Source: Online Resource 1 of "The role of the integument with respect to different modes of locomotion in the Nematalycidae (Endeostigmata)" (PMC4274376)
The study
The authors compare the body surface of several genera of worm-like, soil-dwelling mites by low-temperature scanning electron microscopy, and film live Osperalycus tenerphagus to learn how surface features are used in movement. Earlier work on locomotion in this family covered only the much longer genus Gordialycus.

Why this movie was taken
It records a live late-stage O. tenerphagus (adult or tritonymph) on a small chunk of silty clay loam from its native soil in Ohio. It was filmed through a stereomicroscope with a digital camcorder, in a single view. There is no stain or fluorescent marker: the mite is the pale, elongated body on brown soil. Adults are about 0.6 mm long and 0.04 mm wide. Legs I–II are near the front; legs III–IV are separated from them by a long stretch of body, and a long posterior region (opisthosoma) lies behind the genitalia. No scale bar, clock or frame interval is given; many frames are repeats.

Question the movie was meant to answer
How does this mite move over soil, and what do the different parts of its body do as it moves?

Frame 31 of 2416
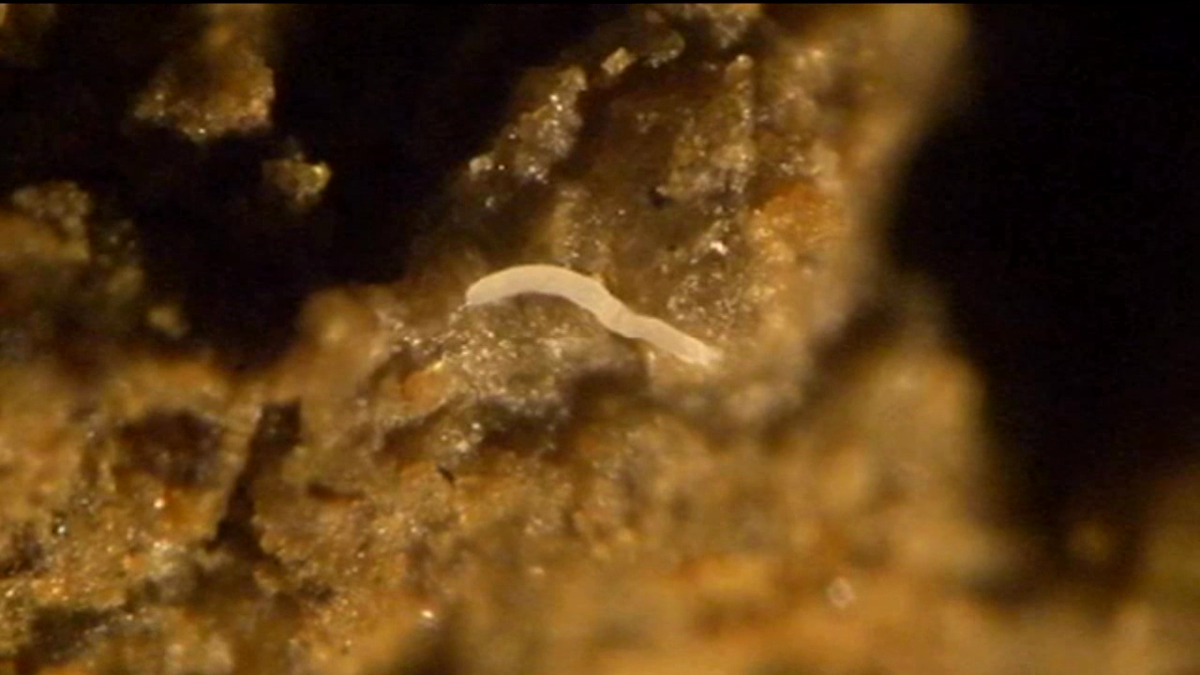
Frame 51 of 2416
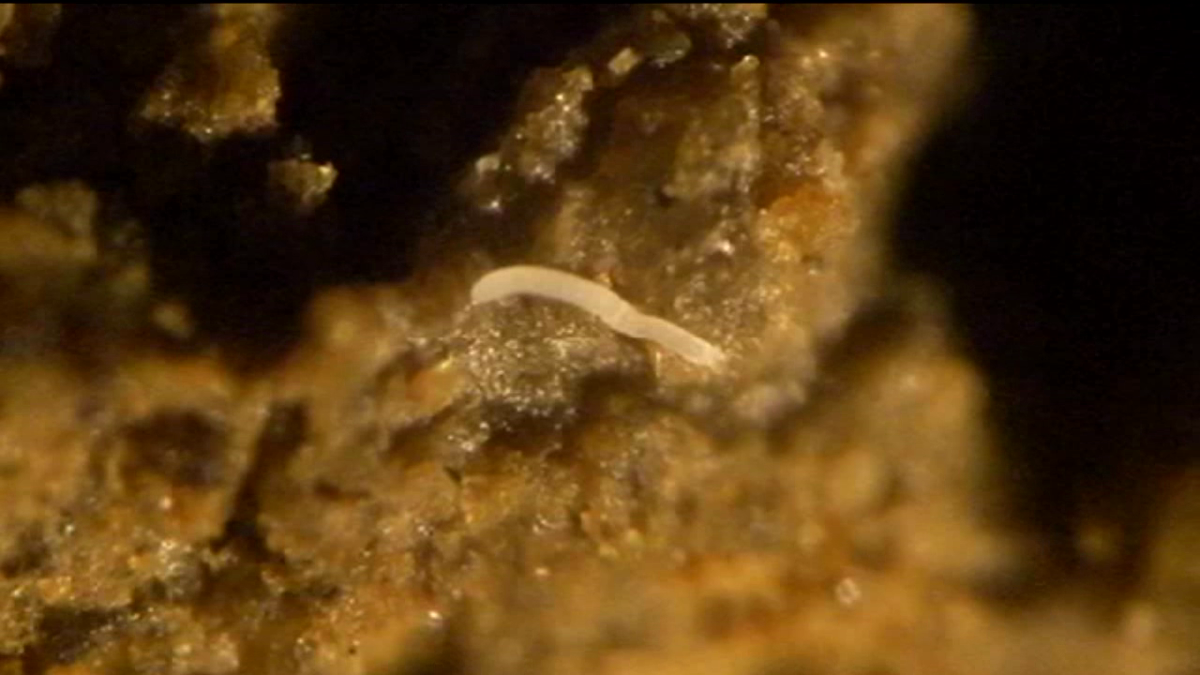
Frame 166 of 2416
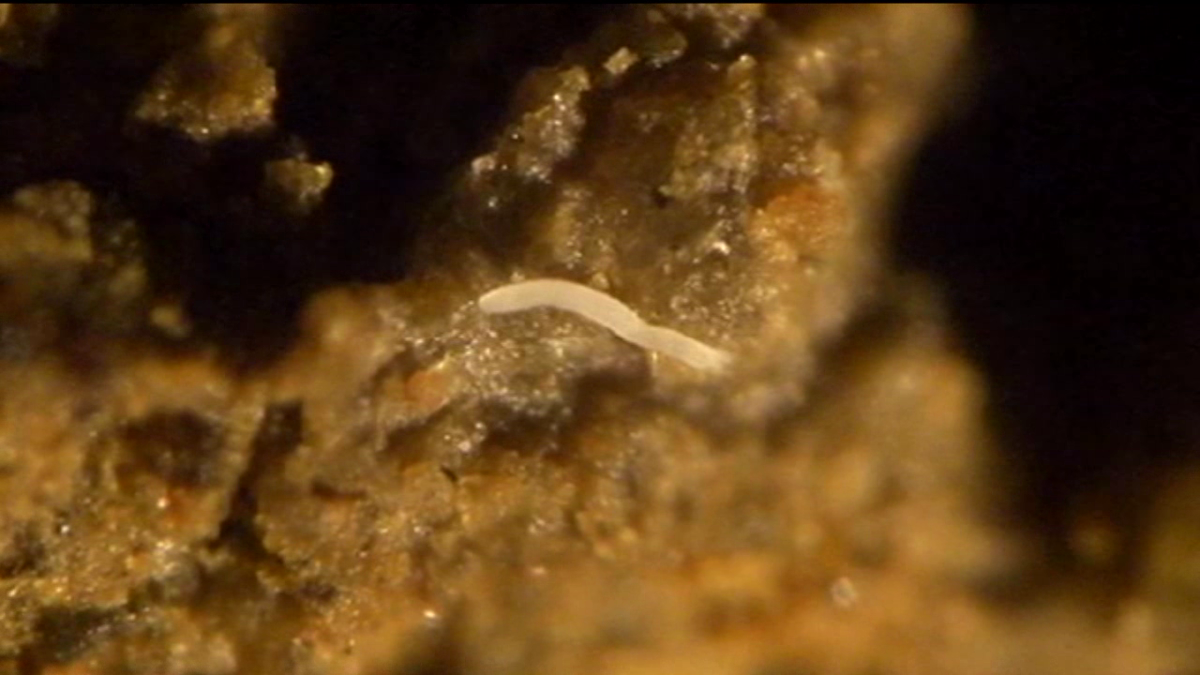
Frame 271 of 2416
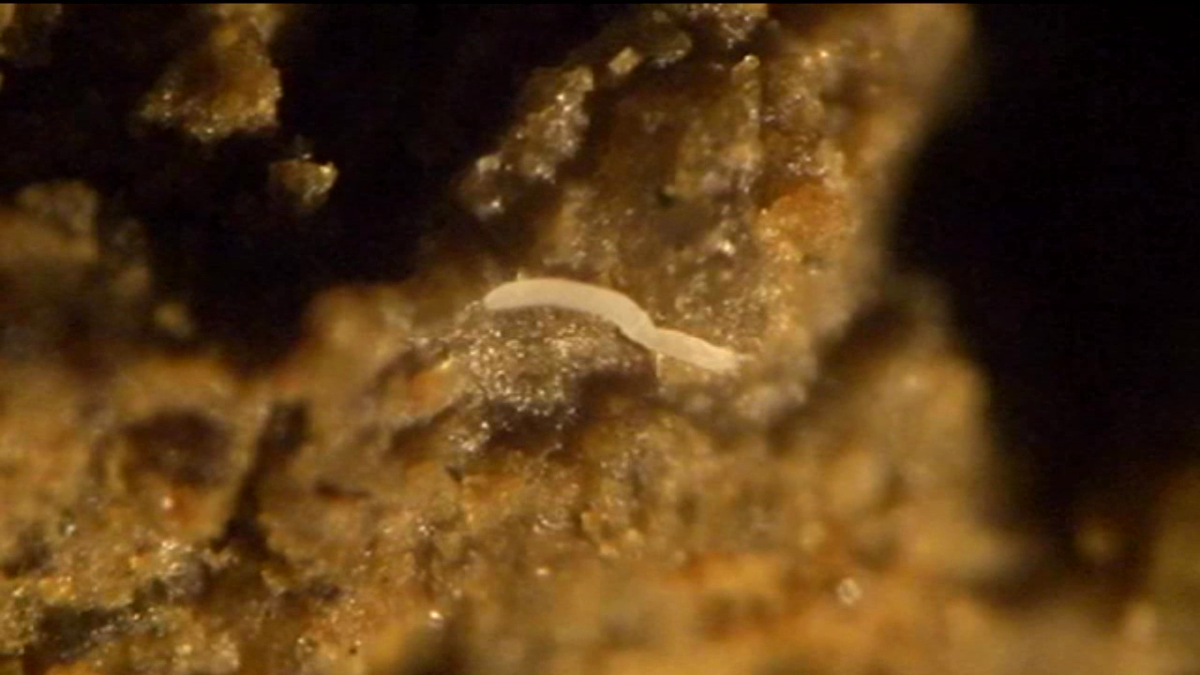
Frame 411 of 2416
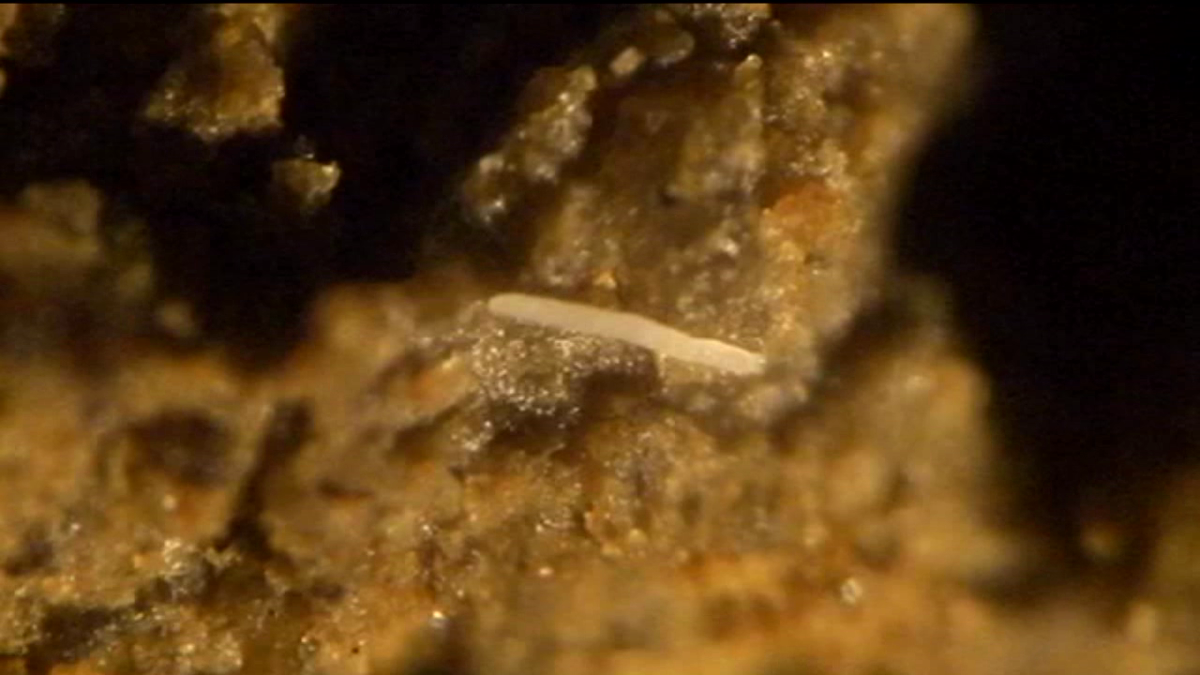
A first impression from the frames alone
The waist opens as the head jumps forward, as if a held pinch releases stored pressure. The frames show a narrow waist through about frame 277, while the bend beside it is both gentle and steep. By frame 346 the waist is nearly as wide as its neighbours, the head is well ahead and the opisthosoma tip has barely moved. By frame 411 the body is nearly straight and longer. It is established that a soft tube of constant volume can be extended by circumferential squeezing or by releasing a constriction. The inference is that the waist works as a valve or latch: it separates front and rear fluid compartments while rear muscles build pressure, and its release extends the body quickly. The background mentions no such mechanism. It is the clearest effective stroke of the movie, but it is seen only once.

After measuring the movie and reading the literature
Mite's waist widened once before its head advanced
In one of 13 forward head steps of a worm-like soil mite, the waist first widened by about 15% while the trunk pushed into a stationary front, and then waist and front moved ahead together; this fits a push from the anchored tail better than a pinched valve letting go.

What speaks against the finding comes first. Waist opening precedes head advance in 1 of 13 head steps, and only 1 of 4 waist openings is followed by a clear advance. Across the movie, waist change and head advance are unrelated (r = -0.06). Pressure and muscle action, which a valve claim needs, cannot be tested here.

The single event is real but modest. With the tail tip fixed, the narrowest width rises from 21.8 ± 0.5 to 25.0 ± 0.4 px, mostly in frames 306-321, with background drift below 0.2 px. The head front stays at 345 px until frame 321 and reaches 363 by frame 341. A cruder thickness check was ambiguous, and a roll of the body is not excluded.

Tracking surface patches shows how the stroke is built. From 306 to 321 the trunk and the dorsal notch advance 13-14 px while the front moves 0-2 px, so the notch-to-front gap shrinks from 34 to 21 px. From 321 to 341 notch and front advance together by 15-19 px and the gap stays at 21 px. The front therefore never lengthens, as a burst of released fluid should make it do. The trunk arches during the opening and straightens only after the head has stopped. Several other head steps, such as frames 121-141 (+7.9 px), happen with the waist still narrow.

The best reading of this event is ordinary: an extension wave from the anchored tip pushes the trunk into a stationary front, thickening the waist, and then carries both on. Legs may help in the second half. That part is inference.

The close-up, Online Resource 4, pairs things the other way. In its one cycle the front's projected area grows from about 72,000 to 86,000 px as the leg region narrows (r = -0.97, frames 101-165), and shrinks as the region reopens (r = -0.88, frames 165-285); narrowing is detectable slightly before front growth. Body tilt contributes. This agrees with the authors' model, not with a valve, and also differs from the main-movie event.

The source paper describes the anchored tip and forward extension waves for this movie, and constriction and expansion of this region as a hydraulic device. It does not state the order seen here. The nearest paper beyond it, the medfly larva's latch, releases in about 3 ms and is not comparable. What is left as new is one event's phase order. Two-angle filming with surface marks over many strokes would settle it.

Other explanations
1. Valve or latch releasing stored pressure (first reader): about 5%. For: opening precedes the largest head step, once; before frame 450 width weakly leads head advance (r up to 0.31), driven largely by this event. Against: 12 of 13 head steps lack it, five starting with waist width below 23 px (for example 121-141, +7.9 px at 20.5 px); 3 of 4 openings bring little or no advance; overall r = -0.06; the front shortens and never re-extends; advance is slow. In Resource 4 the front fills while the region narrows.
2. Roll or changed viewing angle of a flattened body, or legs III-IV moving out of view: about 15%. For: single view; widening coincides with a lift off the soil; the vertical-thickness check is ambiguous. Against: surface patches at notch and front stay traceable (match 0.91 or more). Not excluded.
3. Legs I-II pull the front, with the waist stretched passively: about 10%. For: the paper says the legs crawl at the same time, legs are seen moving, and they could help in frames 321-341. Against: in 306-321 the trunk moves while the front stays, and the waist gets wider.

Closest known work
PMC4274376 (opened; nearest; source): same species, region, anchored tip, extension waves and hydraulic coupling. Left as new: only the phase order in one event (waist widens against a stationary, shortening front, then both move), with numbers.
PMC9076836 (opened at passages): medfly larvae pressurise the body and release a mouth-hook latch; take-off lasts about 3 ms. Differs: a true latch joining body ends, and ballistic.
PMC11177778 (opened, three words searched): hydrostatic skeleton mechanics; no match for constriction, valve or compartment.
PMC11261639, PMC9884293 (openings only): pressure and constant-volume compartments in soft bodies and robots.
Gordialycus work (Haupt and Coineau 1999) is known only as cited in the source.

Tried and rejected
Against the first reader: 12 of 13 head steps had no prior opening; 3 of 4 openings had no clear head advance; overall width-head r = -0.06.
Against or limiting my reading:
- One event only; width weakly leads head before frame 450 (r up to 0.31).
- Vertical-thickness check at three thresholds ambiguous, the minimum falling at different places.
- One trunk patch (start x=600) drifted, lowest match 0.82.
- Resource 4 differs from the main-movie event: narrowing with front filling (r = -0.97 over frames 101-165), reopening with front emptying (r = -0.88 over 165-285). Narrowing was detectable at 107 and 115, front growth at 119. Body tilt contributes, some stations hit a 199 px ceiling, and heights do not separate cause from effect.
Artefacts: soil shifts of 5-7 px near frame 246 and 2.4 px near 376, but under 0.2 px over 306-346. No exact duplicates among decoded frames. A check returned nothing and was rerun.
Resource 2 straightening at about 371-401: no waist to test. Literature searches found no published valve of this kind.

